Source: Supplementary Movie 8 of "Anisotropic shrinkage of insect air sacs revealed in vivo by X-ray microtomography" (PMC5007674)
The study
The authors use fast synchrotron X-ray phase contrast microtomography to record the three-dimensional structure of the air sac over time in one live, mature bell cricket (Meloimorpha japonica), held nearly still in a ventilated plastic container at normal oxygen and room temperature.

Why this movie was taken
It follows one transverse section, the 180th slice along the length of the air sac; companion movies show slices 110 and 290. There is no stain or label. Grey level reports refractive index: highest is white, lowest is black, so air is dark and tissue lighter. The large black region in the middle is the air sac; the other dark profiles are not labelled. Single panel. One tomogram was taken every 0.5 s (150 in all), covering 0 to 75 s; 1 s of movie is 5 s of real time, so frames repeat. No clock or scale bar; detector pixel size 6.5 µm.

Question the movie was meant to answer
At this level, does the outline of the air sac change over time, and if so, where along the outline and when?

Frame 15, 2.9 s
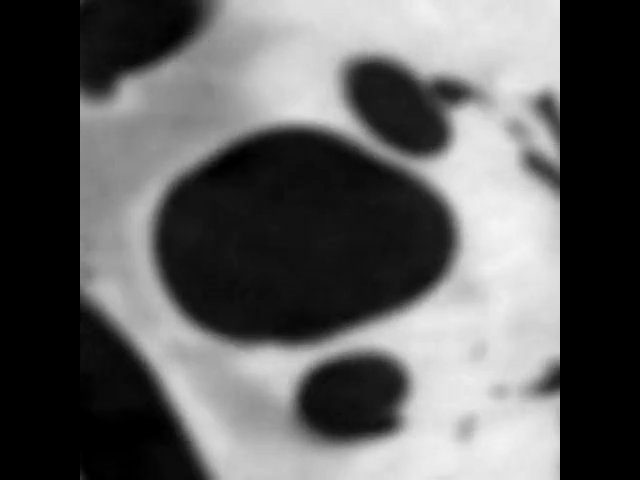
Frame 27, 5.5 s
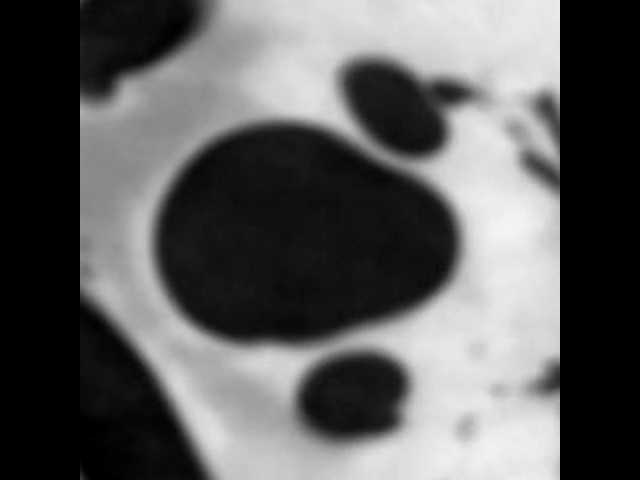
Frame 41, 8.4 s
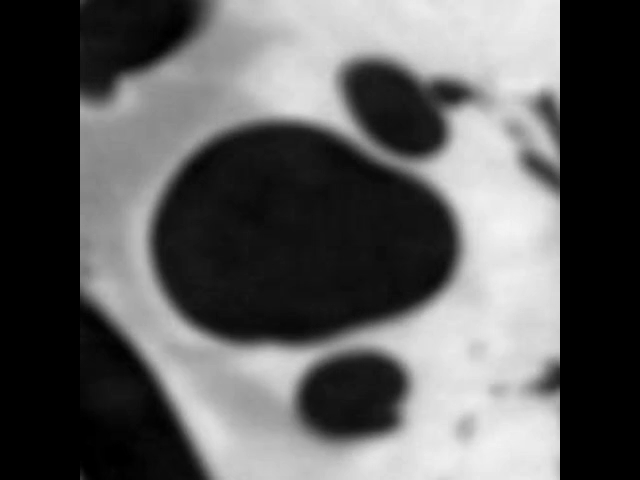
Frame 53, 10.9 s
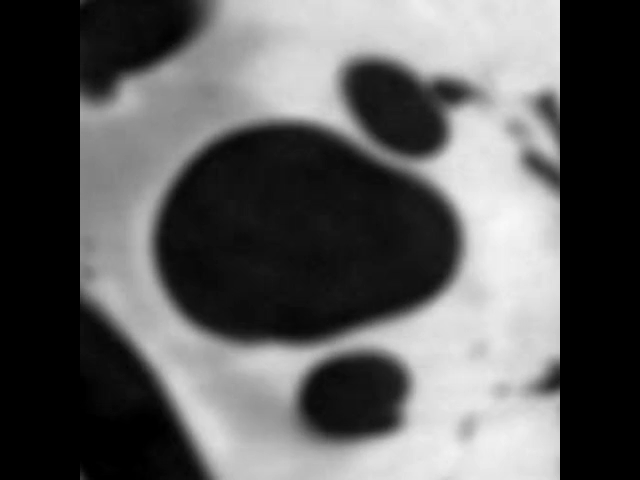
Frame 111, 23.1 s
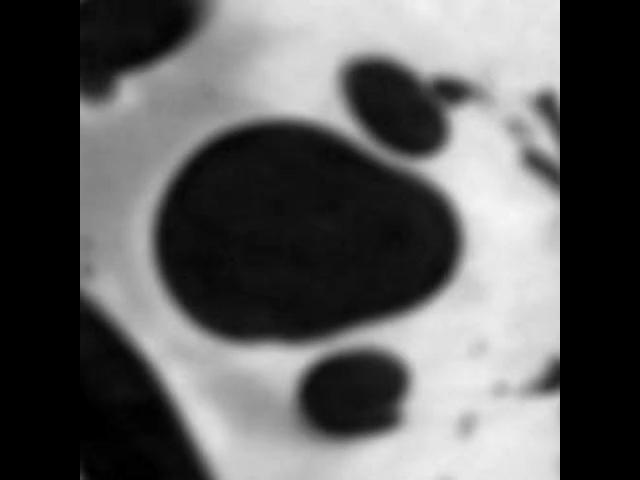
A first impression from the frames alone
The small neighbour narrows before the sac yields, and the shared partition moves toward it. Seen: according to the notes the neighbour narrows by 6 to 8% about half a second before the sac is most deformed. In the frames at 2.9, 36.3 and 47.1 s its sac-facing side has retreated and the sac's dent is shallower or straighter. Inference: if the partition is a flexible membrane between two air spaces, it works as a differential pressure gauge, and its movement means that sac pressure briefly exceeds the neighbour's. The neighbour may vent first through its own route, or the sac may be pressurised before it loses air. Oblique displacement of the neighbour through the slice is the main alternative. Sequential emptying of adjacent air spaces would hint at directed airflow.

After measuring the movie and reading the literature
A breathing tube narrows before its sac dents
In one live cricket, an air tube lying against an air sac narrows by about 7% some 0.7 seconds before the sac loses area at that level, in 7 of 7 pulses; the shared wall starts moving on both sides at once, so which one drives the other is not settled.

What could not be shown comes first. Nothing here identifies the driver: no muscle is resolved, and neither pressure nor airflow was measured. The most direct test of "tube first", timing the two faces of the wall between tube and sac, found no lead; both start together, the sac face perhaps 0.1-0.2 s earlier, below resolution. The effect appears in none of the five other movies opened: at slice 290 trunks widen by 1-2.6% instead, slice 110 had no measurable profile, and the renderings may hide the moving flank.

The observation itself is sound. In 7 of 7 pulses the small air profile beside the sac's dent loses 6.7-7.7% of its area against a quiet scatter of 0.39%, while the lower trunk barely changes. Its half-fall precedes that of sac area by 0.74 s (SD 0.10, 7 of 7), whatever the threshold. Because one tomogram takes 0.5 s, differently oriented edges are sampled at slightly different moments; like-oriented edges keep the order in 7 of 7, by 0.39 s on average, though once by only 0.15 s. So the tube narrows before the sac loses area and before its upper-left wall dents, but not before the shared wall moves.

The pressure-gauge reading is partly supported. The wall moves toward the tube and the sac bulges there, as a push from the sac would give. Yet the partition thickens by 3.2-6.0 px in 7 of 7 pulses instead of moving as one membrane; the lower partition thickens too, by up to 3.0 px in some. The tube's left flank, which faces tissue, also retreats. Tube loss is nearly constant (CV 5.5%) although sac loss varies (CV 32%), with a weak correlation. I favour an external squeeze on both spaces (about 50%) over sac pressure (about 30%).

The paper has half of this. Fig. 2b plots trachea 1, which I infer is this profile, dipping about 5% at the same times, and the text suggests it is driven by sac slices 150-210. By eye its curve leaves baseline about 0.5 s before the sac segment in 7 of 7 pulses, though the troughs nearly coincide in most. The order is not stated. The nearest opened paper remains the source; nine searches found no such order elsewhere. What is new is the order, the one-sided squeeze and the thickening, in one animal at one level. The raw volumes, segmented slice by slice, would show where the squeeze begins.

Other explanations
1. Sac pressure, raised by compression elsewhere, pushes the partition into the trunk (the reader's gauge; close to the authors' internal-pressure idea). About 30%. For: both faces start together, the sac face possibly slightly earlier; the sac bulges there. Against: the partition then thickens in 7 of 7 rather than moving as one membrane; the left flank also retreats; trunk loss scales weakly with sac loss (r = 0.36, n = 7; 0.56 without the truncated last pulse). Sac area just before onset is not consistently raised (-0.45 to +1.0%).
2. The trunk vents first by its own route. About 5%. For: whole-trunk volume falls (Fig. 2b). Against: one-sided indentation with the far side moving outward. No flow data.
3. Oblique displacement through the slice. About 5% as main cause. For: the far edge shifts 1-4 px. Against: one flank moves 8-9 px, and trachea 1, which I identify with this profile, loses about 5% of its volume at these times.
4. Reconstruction or timing artefact. About 3%. Against: 7 of 7, like-oriented edges, three thresholds, steady lower trunk.
5. Gut peristalsis or a heart/haemolymph pulse as the agent. About 7%; not distinguishable here.

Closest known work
PMC5007674 (source, opened, read in full) is nearest: same animal and pulses, trachea 1 and sac segment volumes plotted, sac-to-trachea driving suggested. Left as new: the trunk narrows before the sac segment loses area (7 of 7), is squeezed from one side, and the partition thickens.
PMC11418177 (opened, passages): hawkmoth thoracic air sacs change volume as flight muscles contract. Same: muscle-driven sacs. Differs: flight, moth, no trunk-before-sac order in passages read.
PMC3061581 (opened, passages): air sac compression with coelopulse-like movements in Manduca pupae by MRI. No trunk/sac order in passages read.
PMC2672055 (abstract only): grasshopper heart flow; different structure.
Nine searches returned no report of a trunk leading an adjacent sac; they cover only open PubMed Central titles and abstracts.

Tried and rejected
Partition-face timing, the direct test of whether the trunk leads the sac at the shared wall: no lead found. Lower-partition control for thickening: smaller but not zero. Rendered Movies 2-4: event-consistent change on the sac, none clear on the trunk, uninformative if hidden. Optical flow: meaningless inside the featureless sac, so edges are used. Slice 110: lower-trunk contour did not close, small profiles too noisy. Phase-locking to slice 110: none evident in 7 pulses. Odd-even jitter of about 0.5% is far smaller than the effect.

